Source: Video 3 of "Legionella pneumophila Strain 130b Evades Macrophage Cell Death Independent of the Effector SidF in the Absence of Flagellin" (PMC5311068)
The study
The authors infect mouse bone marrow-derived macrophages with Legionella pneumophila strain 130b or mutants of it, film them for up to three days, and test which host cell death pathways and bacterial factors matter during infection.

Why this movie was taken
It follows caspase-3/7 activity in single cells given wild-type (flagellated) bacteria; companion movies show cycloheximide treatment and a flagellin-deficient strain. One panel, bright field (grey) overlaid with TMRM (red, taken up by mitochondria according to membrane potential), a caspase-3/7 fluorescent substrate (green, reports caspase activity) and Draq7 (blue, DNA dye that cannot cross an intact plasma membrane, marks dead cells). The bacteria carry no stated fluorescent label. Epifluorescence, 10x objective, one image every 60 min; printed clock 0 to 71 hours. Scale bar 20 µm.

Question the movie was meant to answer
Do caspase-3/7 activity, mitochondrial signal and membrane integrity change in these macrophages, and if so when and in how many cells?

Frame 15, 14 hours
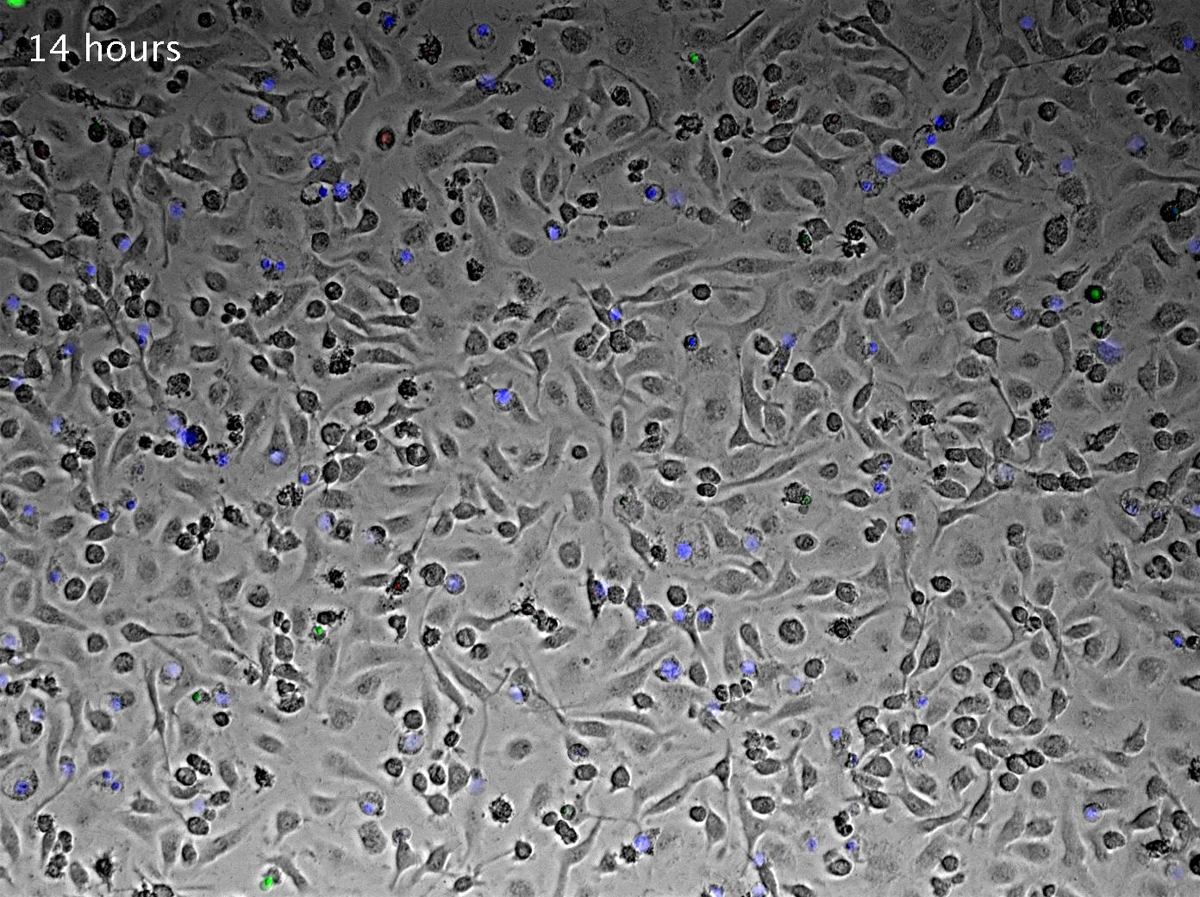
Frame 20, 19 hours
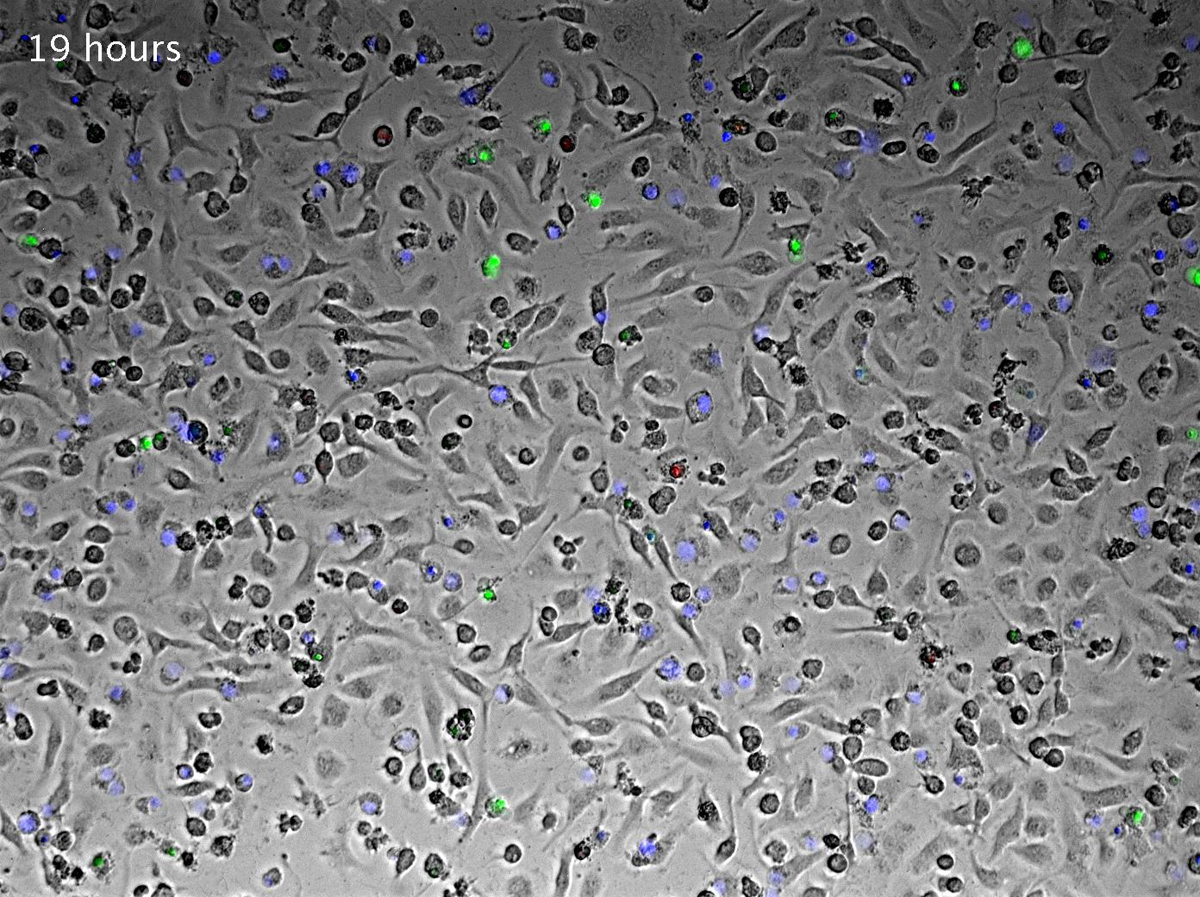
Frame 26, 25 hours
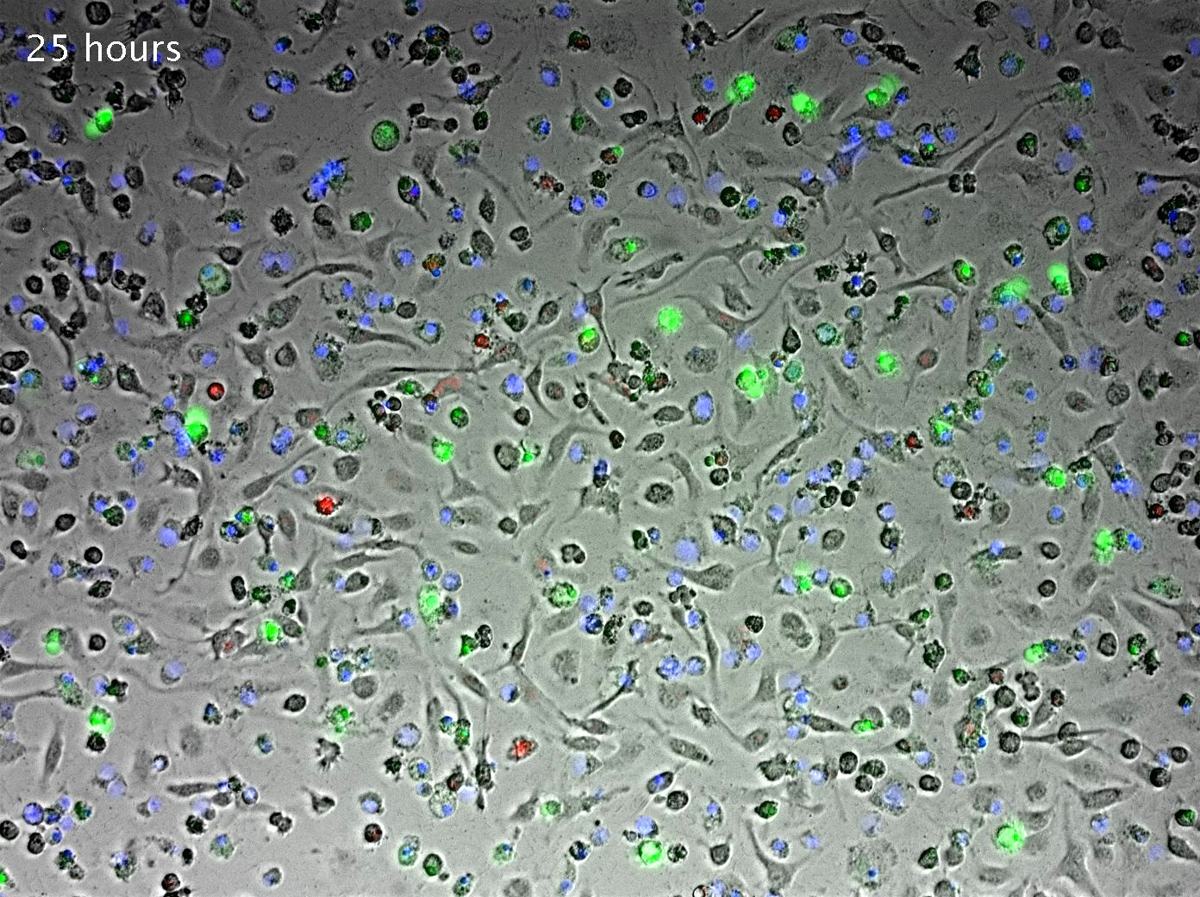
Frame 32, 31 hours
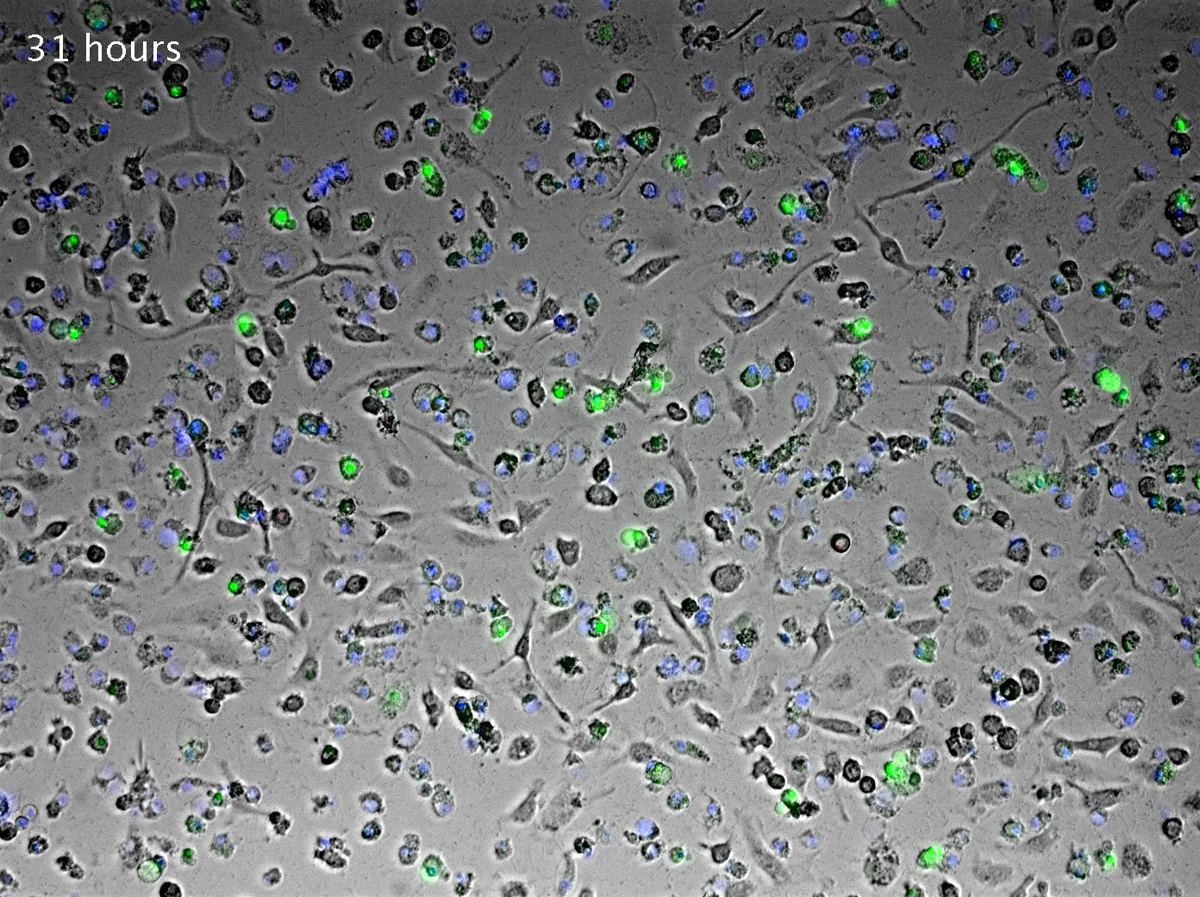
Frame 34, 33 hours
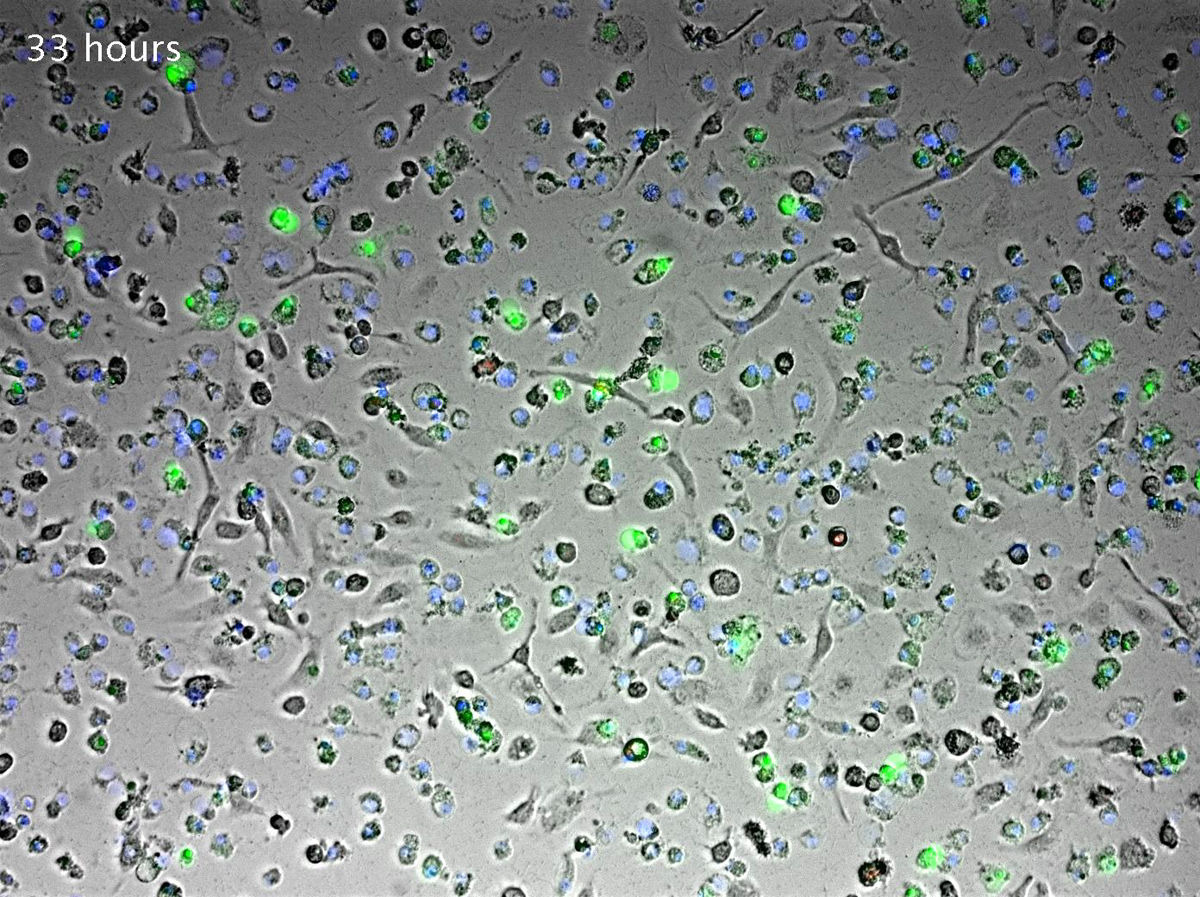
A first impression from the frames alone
The dominant death route changes from caspase-negative lysis to caspase-first death. Frames: Draq7 rises from 6 to 14 hours mostly in pale, swollen cells around one stained nucleus, with few caspase-positive cells. Earlier counts found caspase signal first in about 14 of 97 newly stained cells at 6 to 14 hours, about half at 20 to 25 hours and most at 26 to 35 hours. Established knowledge: flagellin can trigger NLRC4 pyroptosis. Inference: either two macrophage subpopulations die by different routes, or a macrophage that escapes flagellin sensing early is committed to slower apoptosis later. The second reading makes apoptosis a fallback of the same infection. It rests on one field, and hourly images can miss brief caspase activity.

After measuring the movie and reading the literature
Late macrophage deaths turn caspase-first without needing flagellin
In one filmed field of Legionella-infected macrophages, 54 of 67 early deaths showed no executioner-caspase signal while 103 of 151 deaths a day later showed it before the membrane failed; a strain lacking flagellin changed the same way at about the same time, so escape from flagellin sensing is not needed to explain it.

What cannot be tested here comes first: the movies carry no inflammasome reporter, no bacterial label and no uninfected control, and show one field per condition. The order of signals is seen; the death pathways are inferred.

The first reader saw macrophages given flagellated Legionella die first by lysis without caspase signal and later with caspase-3/7 first. That is in the pixels. After removing events that could be drifting corpses, 10 of 67 deaths at 6-14 hours were caspase-first and 54 had no signal; at 26-35 hours 103 of 151 were caspase-first and 3 had none. Image strips show spread cells becoming pale round one nucleus early, and shrinking cells turning green, then blue, late.

Three results go against a clean switch. Late in the movie, neighbouring spots are green by chance in about 20% of cases, so true caspase-first is 50-60%. At a strict green threshold, 94 of 192 late deaths (unfiltered) count as negative. And green background jumps at 22 hours in all three movies, sharpening the apparent step. The change still survives in frames without raised background and with late thresholds set eight to twelve times higher. It is a gradual change in mix.

The interpretation fails on the paper's own control. Without flagellin, none-signal deaths fall from 17 of 25 to 5 of 84 and caspase-first rise from 5 of 25 to 57 of 84, with midpoint 21.8 against 22.8 hours. Flagellin is associated with a modest early excess: caspase-negative deaths before 15 hours are 55 of 432 with it and 18 of 254 without (p = 0.02, one field each). By 15-21 hours the strains do not differ (53/432, 35/254), while cycloheximide has 4 of 310. So infection keeps causing caspase-negative lysis without flagellin, and cycloheximide is only a partial parallel.

The paper's knockouts fit overlapping routes: losing BAX and BAK lowers late death and losing caspase-11 delays it, though not at higher dose. Against an apoptotic reading, caspase inhibition barely slows killing, a blot to 24 hours shows no cleaved caspase-3 in the flagellin-less infection, and pyroptotic macrophages can turn caspase-3/7 positive.

One caution about the source: it describes caspase activity 'immediately' after WT infection and cites this movie, but bright green objects are 0-0.6% to 10 hours and 15-20% at 25-33 hours. One field and unknown display settings make this a caution, not a refutation.

An early NLRC4-dependent and a later independent phase is already described for Burkholderia. I rate this a new case of a known kind.

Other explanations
Committed fallback after escaping flagellin sensing. For: time order; known in macrophages lacking caspase-1/11 or gasdermin D. Against: ΔflaA, with no flagellin, shows the same change (17/25 none early, 5/84 late). Needed test, following NLRC4- or gasdermin-deficient cells one by one, cannot be run here. 0.05.
Two pre-set macrophage subpopulations. For: both forms occur at all times (10/67 early WT deaths green first). Against: no marker; not testable. 0.1.
Late caspase signal as part of pyroptosis. For: pyroptotic macrophages become DEVD-positive (PMC7408007); 44/151 same-hour; caspase-11 effect in Fig. 6E. Against: 103/151 are green at least one frame before Draq7, and many shrink first. 0.15.
Display, chance overlap or tracking alone. For: background jump at 22 h in three movies; chance green 20% late; 112/544 WT events dropped as possible drift; cycloheximide also trends. Against: change survives the drift filter, dim frames and raised thresholds; cycloheximide shows green first in 29/48 early, so the probe works then. 0.05.
Delay from caspase to Draq7 enriching early entries for lysis. Against as sole cause: median lag 1-3.5 h, while green onsets rise from 0.8/h to 23.5/h. Counted within the best account.

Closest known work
Nearest: PMC3953413 (opened), Burkholderia in macrophages: early NLRC4/caspase-1 pyroptosis in wild type, later NLRC4-independent death and caspase-1-independent caspase-7; caspase-1/11 knockouts die by delayed apoptosis. Same early/late layout; differs in bacterium, population assays and knockouts for the apoptotic arm.
PMC5311068 (source, opened): late caspase-3/7 and BAX/BAK apoptosis in ΔflaA as population curves.
PMC2657210 (opened): flagellin/NLRC4/caspase-1 activates caspase-7, not caspase-3, within 2 h of Legionella infection; early, by blot.
PMC7408007 (opened): caspase-3/7 switched on during pyroptosis and unmasked without gasdermin D; no infection-time change.
PMC6505044 (opened): caspase-1 drives apoptosis in gasdermin D-deficient cells; needs the mutation.
PMC5542441, PMC5830643, PMC10275475 (not opened; search results only): caspase-8 route below NLRC4; TNF-licensed death in Legionella infection.
Left as new: single-cell order of caspase signal and Draq7 in intact macrophages with Legionella, changing similarly with and without flagellin in one field each.

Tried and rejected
Display jump as whole cause: not supported (a check was the same script failing on a coding error). Drifting corpses as cause of the early negative class: filter removed 19/73 of it in WT at 6-14 h and 16/69 at 15-21 h but the trend stayed; some doubtful crops remain in ΔflaA (about 4 of 16 by eye). Old corpses turning green late: only 0-12% exceed threshold 20 through frame 46. Stage drift: about 12 px early, then small. Cycloheximide as a full match for infection: rejected, since it lacks the 15-21 h caspase-negative deaths (4/310). TMRM: little displayed after the first frame, not used. MCL-1 literature search: nothing relevant.

